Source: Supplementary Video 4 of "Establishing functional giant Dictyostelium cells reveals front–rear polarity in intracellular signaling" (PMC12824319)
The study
The authors enlarge Dictyostelium discoideum cells by partly blocking cytokinesis (the myosin II inhibitor blebbistatin plus shaking culture), giving multinucleated giant cells, and use them to image signalling inside single living cells.

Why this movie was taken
It is one of a set following cAMP inside single giant cells during spontaneous signalling after starvation in buffer. The AX2 (wild-type) cell expresses Flamindo2-RFP, a cAMP probe that dims as cAMP rises, joined to a red protein that does not respond to cAMP. The RFP/Flamindo2 ratio corrects for probe amount and cell shape, and rises with cAMP. Left: the cell in false colour, apparently this ratio; no colour key is shown. Right: cell outlines accumulated over time, apparently from purple/blue (early) to red (late). Spinning-disk confocal, 60 frames, about 5 s apart, clock 0 to 295 s. Scale bar 20 µm.

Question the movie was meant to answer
Does the cAMP signal change over time within the cell, and if so where do any rises and falls begin, and how does this relate to the cell's movement?

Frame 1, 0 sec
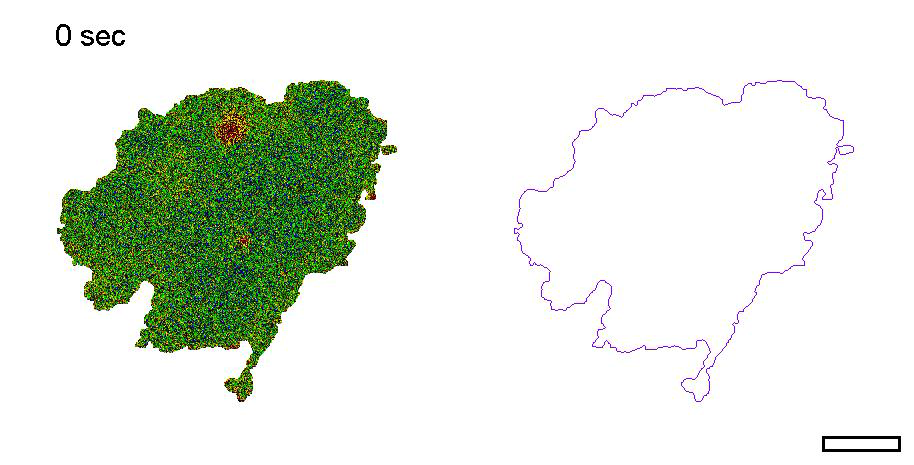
This is one giant Dictyostelium cell, about 80 µm across where an ordinary amoeba is 10 to 15 µm. Nuclei have accumulated in a shared cytoplasm because cytokinesis was partly blocked. In normal starved cells, cAMP is both messenger and chemoattractant: extracellular cAMP binds the receptor cAR1, G proteins activate the adenylate cyclase ACA, and new cAMP is partly secreted to neighbours. Receptor adaptation and phosphodiesterases, including RegA inside the cell, then end the pulse, which typically recurs every several minutes. A small cell fills with diffusing cAMP within about a second, hiding where a rise begins; this cell is large enough that a gradient might survive between 5 s frames.

The cytosol now appears to be at or near a resting level, since the RFP/Flamindo2 ratio is fairly even from margin to margin, with no broad gradient. Two spots are higher, one about 8 µm wide near the upper margin and a smaller one near the centre. They could be local cAMP, but more probably are organelles where Flamindo2 is scarce or quenched; whether they persist will help decide. The cell extends many rounded lobes and one thin, knobbed process, perhaps a trailing tail, but a single outline cannot show its direction.

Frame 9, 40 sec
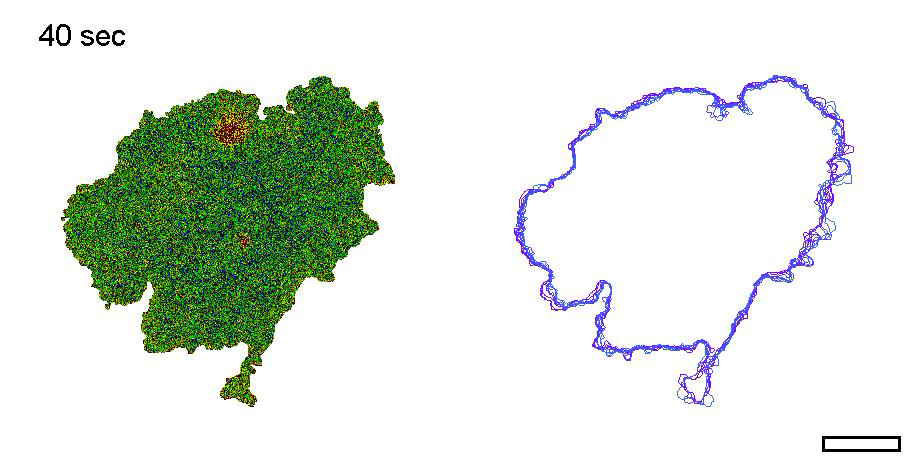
The giant cell stays at its resting cAMP level for these 40 s: the RFP/Flamindo2 ratio neither climbs across the cytoplasm nor forms a spreading front. It may be between pulses, but this interval is too short to show that.

Both high-ratio spots persist in place. Free cAMP would diffuse out of an 8 µm patch in well under a second, so a static spot would need a constant local source; this strengthens the view that they are probably probe-poor structures, such as vacuoles, rather than local cAMP.

The cell is active but not migrating. On the right margin, small lobes extend and withdraw by a few micrometres, probably as short-lived actin-driven protrusions, and the cleft in the upper margin deepens. The left and lower margins keep nearly the same outline, so no front has won out. The knobbed process remains; its brief absences, at 10–15 and 30–35 s, are probably outline detection losing its thin neck rather than retraction, because it returns with its knob in the same place.

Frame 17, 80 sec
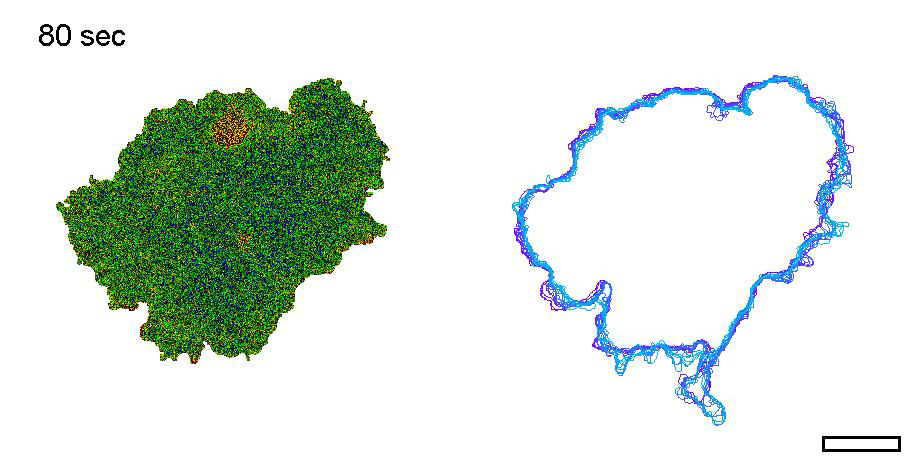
The giant cell is still between cAMP pulses at 80 s. The RFP/Flamindo2 ratio has not risen anywhere across the cytoplasm and, if anything, is slightly lower, a drift small enough to be probe bleaching. Raised values at a few thin margin tips come and go between frames, so they are probably weak-signal noise rather than local cAMP synthesis.

The upper spot keeps its place but weakens and broadens at 75–80 s, with no halo spreading into the cytosol. That fits a probe-poor structure changing shape or focal position better than a cAMP source.

Motility has shifted to the previously quiet lower margin. Narrow projections appear there by 45 s and reach about 4 µm; by 80 s the margin between them has filled out by about 2 µm, probably through actin-driven protrusion. The knobbed process is growing as well: its tip advances about 5 µm between 40 and 60 s, which suits an active protrusion better than a passive trailing tail. Its neck thins by 70 s and it is missing at 75 and 80 s; retraction, pinching off and a lost outline all remain possible. Protrusion thus changes without a detectable cAMP rise.

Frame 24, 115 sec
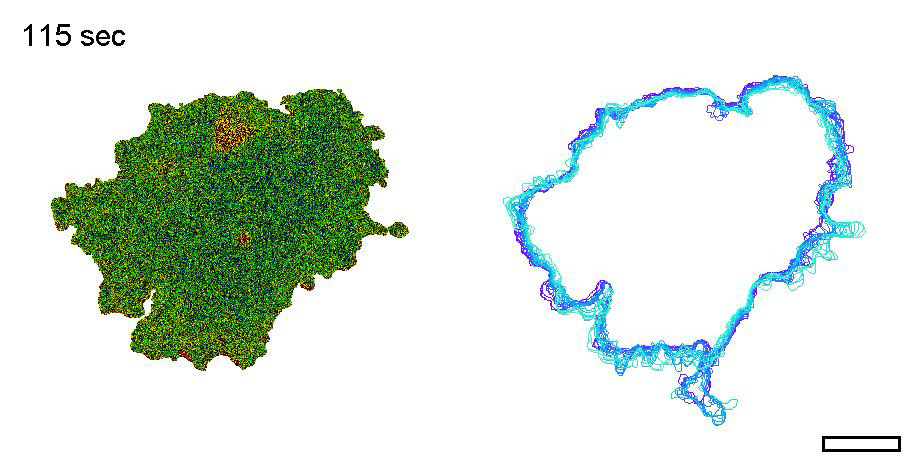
The giant cell has become more motile without a clear cAMP pulse. The RFP/Flamindo2 ratio stays low through most of the cytoplasm. From about 105 s the lower margin reads slightly higher, in a strip a few micrometres deep by 115 s. This could be an early local rise or just weak signal in newly spread, thin cytoplasm; a true pulse should climb further and spread inward. The upper spot looks broader and softer but stays in place, still most like a probe-poor organelle.

Lower lobes advance about 2 µm and crowd the lower-left cleft, the left margin moves outward, and a right-margin projection lengthens about 6 µm into a stalked knob. The upper-right lobe withdraws 2–3 µm after 100 s. Actin protrusion is probably gaining below while contraction or lost adhesion acts opposite, a weak bias rather than migration.

The lower knobbed process reappears attached at 90 s, so its absence at 75–80 s was probably a lost outline; its later absence is unresolved.

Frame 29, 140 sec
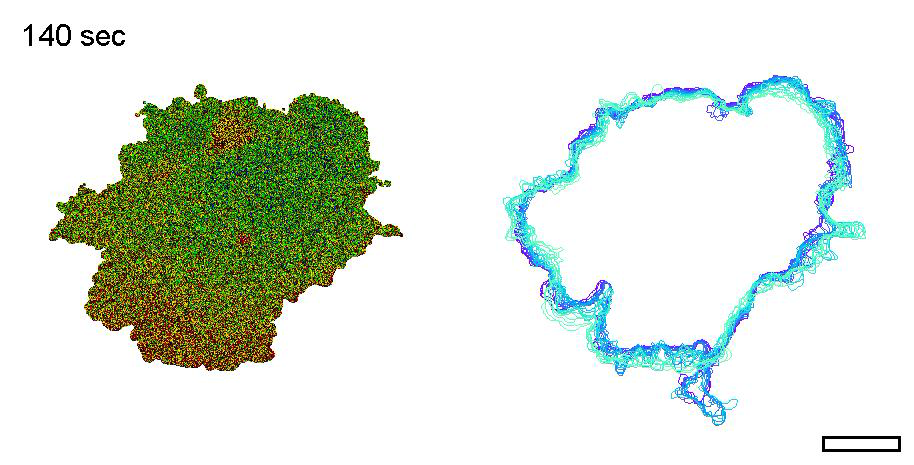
The giant cell is now starting a cAMP pulse from its lower-left side. The raised RFP/Flamindo2 strip seen at 115 s was therefore probably its onset rather than thin-edge noise. By 130 s the rise fills the lower lobes, and by 140 s it grades about 25–30 µm inward and along the left margin, while the upper-right cytoplasm remains near rest.

Free cAMP could probably cross this cell in tens of seconds, so such a graded profile suggests continuing local synthesis, probably by ACA, opposed by phosphodiesterase. Either extracellular cAMP reaching this side first or a locally more excitable membrane could trigger it; neither is visible here.

The same side is expanding: the lower-left cleft fills by 120 s, before the deep rise, and the adjoining lobe advances 3–4 µm. The upper-right margin withdraws slightly. Protrusion and cAMP thus share a side, perhaps through a common upstream signal, but this does not show that internal cAMP drives spreading. The upper spot persists independently of the rise.

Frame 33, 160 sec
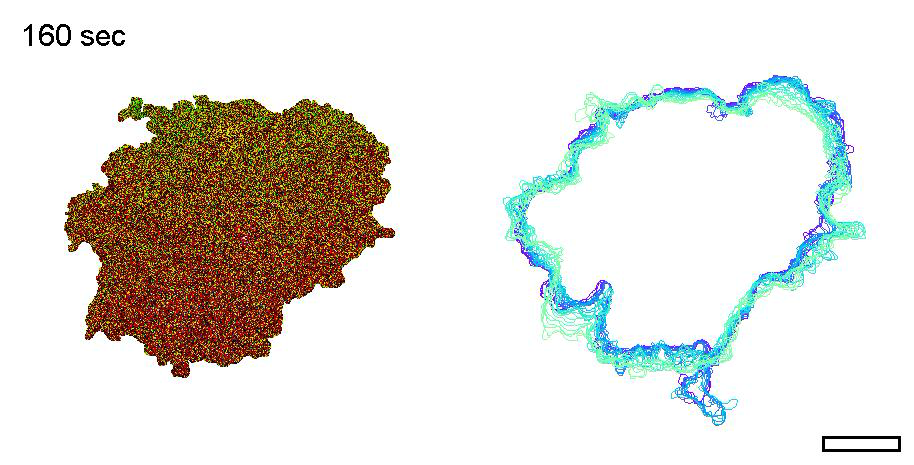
The giant cell's cAMP pulse now spreads through nearly the whole cytoplasm. The raised RFP/Flamindo2 ratio fills the lower half by about 150 s and approaches the upper margin by 160 s, roughly 2–3 µm/s. The front is gradual: diffusion from the lower side could explain much of it. However, the upper-right cytoplasm has caught up while the upper-left margin lags, so ACA is probably also active along other margins, perhaps through receptor-mediated relay. No decline is visible, so synthesis still outpaces degradation.

The two spots now behave differently. The upper spot stays nearly constant until the surrounding ratio matches it and it blends in, as a structure with little responsive cytoplasm would. The central spot instead rises with the cytosol and stays above it, so it probably includes responsive cytoplasm with an added fixed offset.

Movement is mixed. The cell reaches its largest footprint, about 4,100 µm² at 155 s, as the right margin fills out. The lower-left lobe holds the ground it gained, while the left tip and upper-right corner withdraw a few micrometres. A thin upper-left projection lengthens where cAMP is lowest, so local protrusion does not need high internal cAMP.

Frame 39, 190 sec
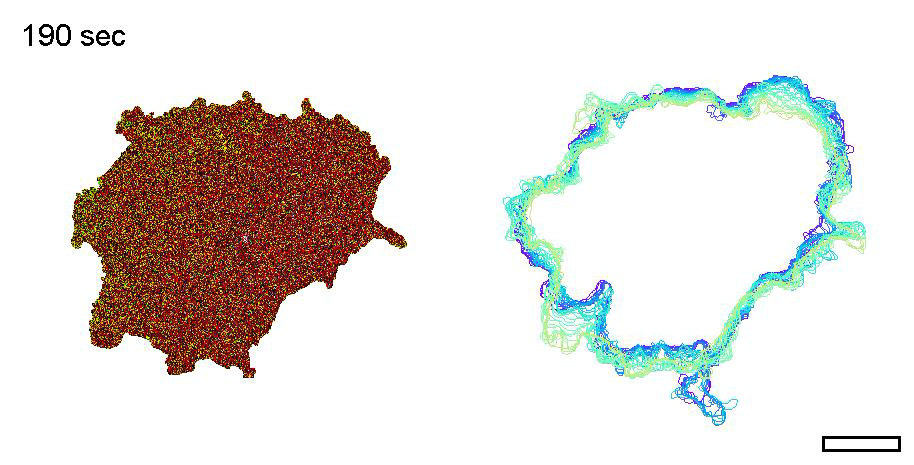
The giant cell's cAMP pulse has reached almost all the cytoplasm and is beginning to turn over. The upper margin catches up by about 175–180 s, while the lower-left lobe and left margin slip slightly from about 180 s, leaving the RFP/Flamindo2 ratio highest toward the right. The lower margin, where the rise was earliest, still holds its peak, so the decline appears first along the left flank, beside the site of onset rather than exactly on it. Receptor adaptation probably shuts ACA down earlier there, letting phosphodiesterase win, while synthesis continues opposite. The fall is still shallow.

The upper spot now reads lower than the cytosol around it, because its ratio has risen only a little and late. It therefore holds little cAMP-responsive cytoplasm. The central spot reads above its surroundings even at the peak, so it is not simply inert.

The cell has begun to contract: its footprint falls from about 4,100 µm² at 155 s to 3,900 µm². The upper-right shoulder withdraws about 5 µm and the left edge about 2 µm, leaving narrow tips between concave stretches, probably through cortical contraction between adhesions. The right process still lengthens about 3 µm, so high cAMP accompanies both retraction and local extension.

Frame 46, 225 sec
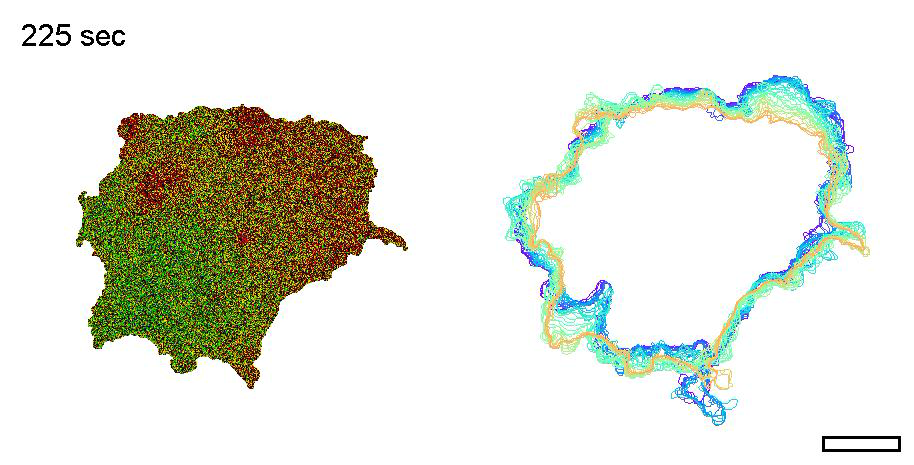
The giant cell is now clearing its cAMP, and the fall sweeps in from the left flank and lower-left lobe. The RFP/Flamindo2 ratio stays near its peak overall until about 200 s, so the earlier dip on that side was only a slow start. It then drops along the left margin by 210 s, deepens in the lower-left lobe by 220 s, and reaches 30 µm or more inward by 225 s, roughly 2–3 µm/s. The right side declines later and stays highest. The fall travels toward the upper right, whereas the rise travelled nearly straight up from the lower margin, so it does not simply retrace the rise. ACA probably adapted first on the left, or RegA was re-activated there first; in Dictyostelium generally both changes end a pulse (PMC10865387). Longer synthesis or slower degradation opposite would sustain the gradient against diffusion.

The central spot stands out again because its ratio falls later than that of the cytosol around it. A patch about 10 µm wide inside the upper-left also stays high; it could be late-clearing cytoplasm or another organelle.

The upper tips retract by 210 s and the upper-right shoulder withdraws further, while a lower projection lengthens about 3 µm. Retraction spans both high and falling cAMP, so local cAMP alone does not set it.

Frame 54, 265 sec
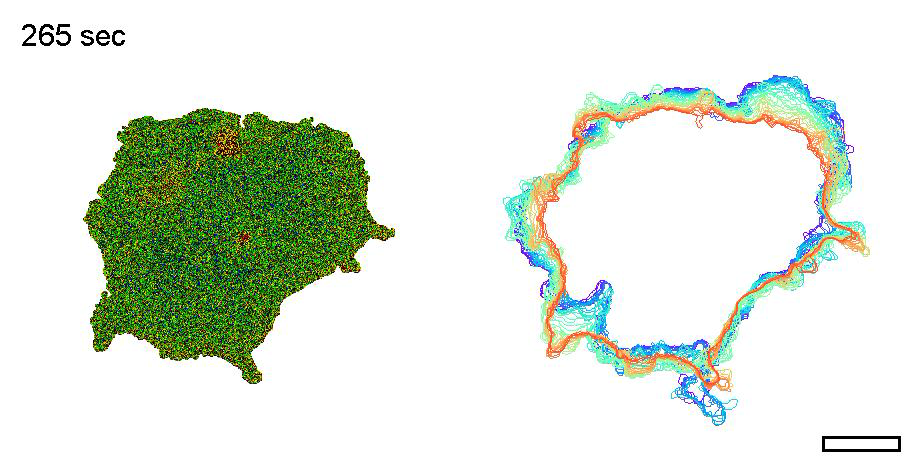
The giant cell has ended its cAMP pulse and is back near resting level, about two minutes after the lower-left rise became clear. The RFP/Flamindo2 ratio falls through the right side mostly by 245 s, with its margin clearing last, by about 260 s. That fits ACA shutting off later there, after which phosphodiesterase, probably RegA, and diffusion erase the gradient.

Clearance is uneven. The upper-left corner and a pocket between the upper spot and the margin stay high until about 250 s, then drop by 260 s. Because they fall, they contain responsive cytoplasm; probably they are partly walled off by organelles or narrow necks, or lingering local synthesis holds them up. The upper-left interior patch also fades, weighing against a purely inert organelle, though a trace remains. The central spot settles back to its offset above the cytosol. The upper spot persists, and at 265 s a thin notch opens from the margin toward its rim, so it may be a buffer-filled gap between lobes rather than an organelle.

The upper-right shoulder withdraws about 2 µm and the right process about 3 µm, and the lower margin hollows between tips. The footprint keeps shrinking, by about 4% in these 40 s. Contraction thus continues as cAMP falls, without clear migration.

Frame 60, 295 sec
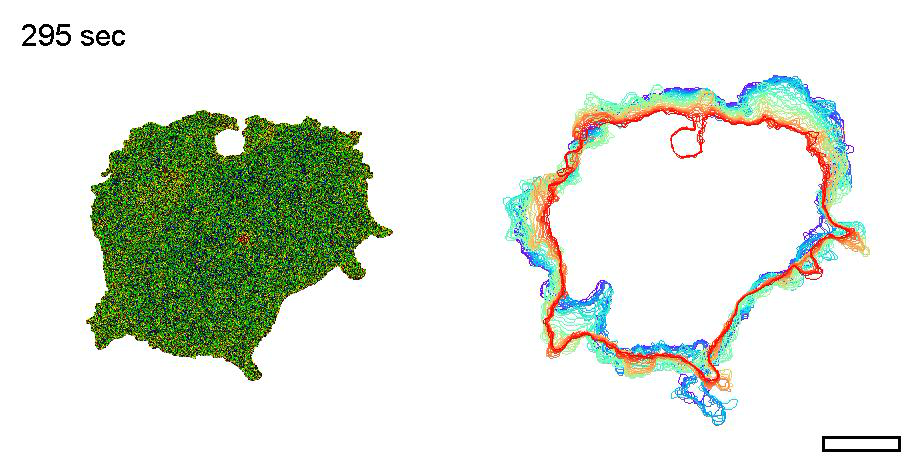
The giant cell is resting again after one complete cAMP pulse. Its RFP/Flamindo2 ratio stays low and nearly even to 295 s, with no new rise at the lower left, where the pulse began. Phosphodiesterase is probably holding cAMP down while the ACA pathway recovers, but the movie ends too soon to measure a pulse interval.

From 275 s, the upper spot is excluded from the cell outline at almost its full size, joined to the upper margin by a narrow channel. This strengthens the reading of a buffer-filled gap between lobes, and explains why its ratio barely followed the pulse. A discharging contractile vacuole would probably shrink, but this space does not, though outline detection makes it appear abruptly. The central spot persists. So does a faint upper-left patch; it barely stood out before the pulse, so it is either a slowly clearing residue or a region altered during contraction.

The left margin withdraws about 1 µm while a small right-side projection lengthens 2–3 µm. The cell now covers about 3,500 µm², some 14% less than at 155 s. Over the movie, retraction of the upper-right shoulder by up to about 12 µm and filling of the lower-left cleft move the cell's centre about 5 µm, mostly toward the lower margin where cAMP first rose, but the lower margin itself hardly advances.

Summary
Starved Dictyostelium cells make cAMP in pulses: receptor activation of ACA raises it, then adaptation and phosphodiesterases such as RegA bring it down. This multinucleated cell, about 80 µm across, shows one such pulse spreading through a single cytoplasm.

The cell rested at a low, even RFP/Flamindo2 ratio until about 105 s while small lobes extended and withdrew. The ratio rose faintly along the lower margin by 115 s, clearly in the lower-left lobes by 130 s, and across nearly all the cytoplasm by 160–180 s. It stayed near its peak until about 200 s. It then fell from the left margin and lower-left lobe, leaving a steep gradient at 225 s, and cleared last on the right by about 260 s, apart from small late pockets. The cell was resting again by 265–295 s.

Rise and fall each crossed the cell at roughly 2–3 µm/s. ACA activation and shut-off were therefore probably staggered across the cell, although diffusion also spreads the signal.

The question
Yes. Internal cAMP rises and falls once, and both changes start locally. The rise begins at the lower to lower-left margin and travels nearly straight up; the fall begins along the left and lower-left flank and travels toward the upper right, a direction turned by about 30–40°. The movie answers this clearly for this one pulse: rest at 80 s, onset at 115–140 s, spread at 160 s, reversed gradient at 225 s and rest at 295 s. It cannot say whether extracellular cAMP or an internal trigger chose those sides.

The relation to movement is answered only partly. The lower-left cleft fills from just before to during the rise, and the footprint is largest at 155 s, about 4,100 µm². It then shrinks by about 14%, while the upper-right shoulder retracts up to about 12 µm over the movie. The cell's centre moves about 5 µm toward the side of onset, more by retraction opposite and cleft filling than by an advancing front. Extension and retraction both occur at high and falling cAMP. One cell and one pulse cannot establish cause.

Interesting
Clearance also travels, along a different axis from the rise. The lower-left falls about 80–90 s after its clear rise, and the right follows later. Regions could run their own adaptation clocks, but a stimulus that shifts direction during the pulse, or uneven RegA re-activation, could also turn the axis; I am moderately confident that timing is local. Video 5, which looks like a later recording of the same cell, again rises from the lower side and falls from the left. Uniform cAMP perfusion should synchronise the fall if local timing follows stimulus arrival, and a regA-null giant cell would test RegA's part.

Upper-left pockets clear late. At 225 s a patch about 10 µm wide stays high; it has mostly faded by 295 s, leaving a trace that barely stood out before the pulse. Organelles or narrow necks could hinder diffusion there, or synthesis could linger. My confidence is low. Photobleaching an inert cytosolic protein would test mixing, and a membrane marker would reveal barriers.

The cell contracts after the pulse rises. Its footprint starts to shrink at about 160 s, as cAMP nears its peak, and its margin becomes concave between narrow tips, as if the cortex contracts between adhesions. In Video 5 the footprint also peaks during the rise and then shrinks, by about a quarter, before levelling off, so a link to the pulse is plausible, perhaps through myosin II. Light damage, recovery from blebbistatin or a dimming outline remain possible; confidence is moderate. Imaging myosin II across several pulses, and in unpulsed cells under equal light, would separate these.

